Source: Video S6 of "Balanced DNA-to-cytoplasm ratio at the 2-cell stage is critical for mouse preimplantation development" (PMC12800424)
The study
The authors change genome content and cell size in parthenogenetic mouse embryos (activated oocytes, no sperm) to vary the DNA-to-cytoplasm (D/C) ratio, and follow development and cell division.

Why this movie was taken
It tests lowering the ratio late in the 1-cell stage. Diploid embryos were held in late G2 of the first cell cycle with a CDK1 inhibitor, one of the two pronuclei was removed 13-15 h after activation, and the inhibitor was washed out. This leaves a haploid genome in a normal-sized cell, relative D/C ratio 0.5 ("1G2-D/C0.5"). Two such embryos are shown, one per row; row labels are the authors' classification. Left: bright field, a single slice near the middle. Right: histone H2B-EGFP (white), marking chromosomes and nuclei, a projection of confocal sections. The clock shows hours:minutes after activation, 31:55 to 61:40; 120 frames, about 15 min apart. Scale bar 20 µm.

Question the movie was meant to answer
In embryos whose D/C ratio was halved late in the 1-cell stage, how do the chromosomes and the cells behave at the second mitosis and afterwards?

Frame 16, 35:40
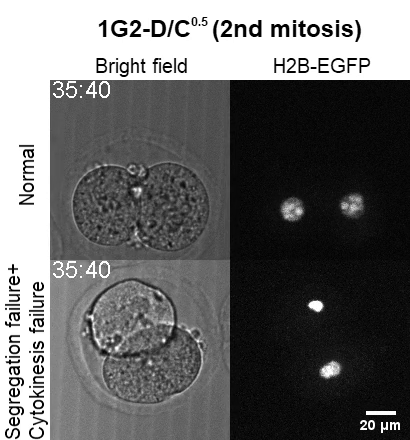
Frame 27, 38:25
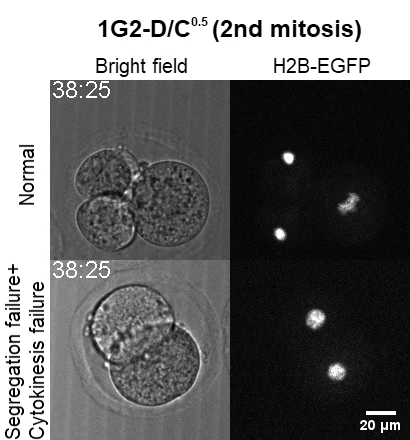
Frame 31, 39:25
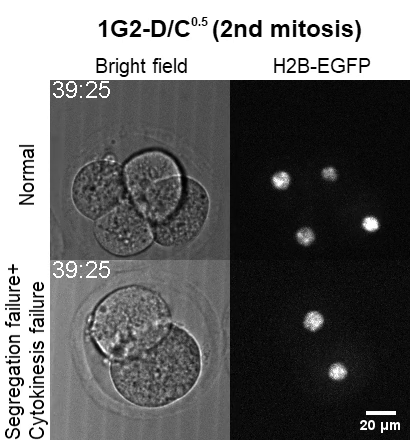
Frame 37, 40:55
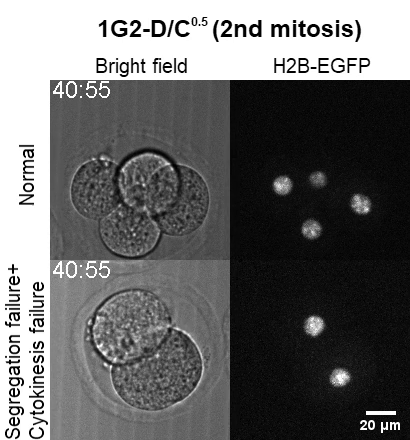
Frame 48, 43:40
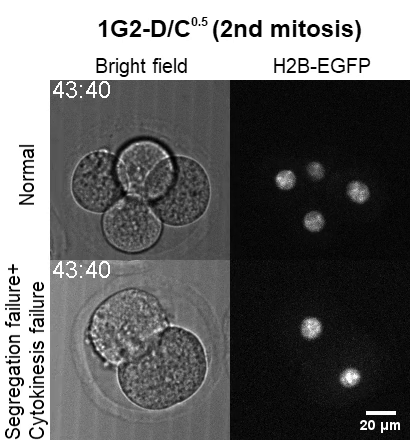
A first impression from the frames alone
Chromatin parts by only about 10 µm and then draws back together, at two different cell stages. Seen: at 34:40 two masses lie about 11 µm apart, then 9 µm, then form one bilobed body. At 59:10 a compact mass sits about 9-10 µm from a spread one, and by 59:40 they form one oval. Successful divisions reach about 23-50 µm. Inference: a shared mode of failure, in which anaphase starts but chromatids stay linked (bridges, unreplicated or entangled DNA, residual cohesion) or spindle elongation fails, so chromatin recoils. The 59:10 case is asymmetric and could instead be misaligned chromosomes.

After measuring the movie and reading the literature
After failed division, paired nuclei draw back together
In mouse embryo cells that separated their chromosomes but failed to cleave, the two sets drew back toward each other in 5 of 6 cells measured, once from only 11 µm apart, and usually spread out again as two nuclei; the supposed second example at a later stage is a different failure with no clear split.

What cannot be tested comes first: no movie here has the bridge or 3D data for this cell that would show why the chromosomes move back. The finding joins two events; one is confirmed, and the other is not the same thing.

In the lower embryo's lower blastomere, two equal masses appear at 34:40, 11.4 µm apart. They come to 5.0 µm by 35:55 while swelling into nuclei. A furrow forms and regresses. The first reader stopped there. From about 44 h the body becomes bilobed again, and two near-equal nuclei lie 12.6 µm apart at 59:10. The gap at 34:40 shows no visible bridge. So the chromosomes were shared roughly equally and stayed as two sets. The single round outline in between is best read as overlap in projection; brief fusion is not excluded.

Does drawing back mean that chromatids were linked? I measured six blastomeres, in five movies including this one, that separated two masses and failed to cleave. Five of six draw back beyond the normal range, including one haploid cell that first reached 31.8 µm and returned to 6.6. A short anaphase is therefore not needed. Four of the five later move apart again, to 11-16 µm. One of six, with a small spindle in Video S2, goes only from 30 to 24 µm. Four completed pairs set the normal range: three lose about a third of their distance, one gains, and none falls below 30 µm. Part of the approach is thus ordinary. In Video S7 the halves are unequal and recoil by half in 15 min, quicker than slow drift, so an active or elastic pull remains possible. Short first separation is seen in 3 of 6 failed cells, so weak spindle elongation may contribute but is not general.

The fourth-mitosis event differs. Chromatin is already an uneven, elongated cluster; at 59:10 a bright end and a diffuse tail are joined by continuous signal, and one nucleus results. Its neighbour goes from ring to single body with no parting. This resembles the monopolar-like and asymmetric spindles of Figs 3 and S3, though no spindle was imaged here, and blebbing could fit an attempted anaphase.

Fig. 5E already shows the first event and its binucleate end, and the text describes furrow regression and binucleate cells. Fig. S5, on this experiment, has no distances. Blocked spindle elongation with failed cytokinesis is known from Plk1 inhibition, slippage from blastocysts. All failed cells measured had a halved D/C ratio, so nothing ties the movement to that ratio. Interest is low.

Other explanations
1. Linked chromatids recoil. For: drawing back is fast (S7). Against in case 1: empty gap at f12, equal masses, two nuclei at the end; S1 upper has saddle 12 at 31.8 µm and still returns. Few gamma-H2AX foci in haploid embryos, though not tested in this group. Ultrafine bridges are invisible to H2B. About 10% for case 1, 15% for case 2.

2. Failed spindle elongation. For: first-seen separation is 11-17 µm in 3 of 6 failed cells (main, S3, S7) against 31-51 µm in the early frames of completed divisions in this movie. Against: 3 of 6 failed cells reach 30-38 µm, so it is not needed for drawing back; projection and sampling limit it. About 40% as a contributor in case 1.

3. Projection: the pair turns toward the viewing axis. For: small round outline at f18-42. Against: smooth fall f12-f17 and visible bilobed contact in S1. About 35% as a contributor to the apparent merging.

4. True fusion into one nucleus that later cleaves. Against: two near-equal nuclei re-emerge without condensation. About 10%.

5. Case 2 as a true anaphase that recoils. Against: continuous chromatin, already elongated at f107-109. About 15%.

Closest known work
PMC12800424 (source, opened): nearest. Same: this embryo, the failure classes, and the drawing back visible in Videos S1, S3 and S7. Left as new: only the measured distances, the 5 of 6 count, the re-separation in 4 of those 5, and the fourth-mitosis cells.

PMC1853238 (opened, passages): Plk1 inhibition blocks anaphase B and ring assembly while anaphase A continues. Same: short separation with failed cytokinesis. Differs: drug-treated cultured cells.

PMC7618924 (opened, passages): mitotic slippage in 3 of 255 mouse and 2 of 223 human blastocyst-stage divisions. Same kind as case 2; later stage, normal ploidy.

PMC11199590 (opened, passages): spindle shape and multinucleation in human zygotes; there not from failed cytokinesis.

PMC9643329: seen in search only, not tested as a match.

Four searches found no paper measuring this in cleavage-stage mouse embryos; a limited search.

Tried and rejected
- Integrated intensity as a DNA measure: rejected; saturation, and the total rose from 27k (f12) to 51k (f14).
- Duplicate or spliced frames: none in the windows printed.
- First segmentation box cut off the right of the panel; repeated.
- Two-Gaussian fits under 5 µm not read as distance.
- My first reading that S7 shows no draw-back: wrong. Thresholding had merged the masses; the fit shows 17.2 to 8.5 then 16.3 µm.
- My first statement that completed divisions simply stay apart: too simple; 3 of 4 lose about a third of their distance.
- A shared mechanism for cases 1 and 2: rejected on symmetry, gap and outcome.

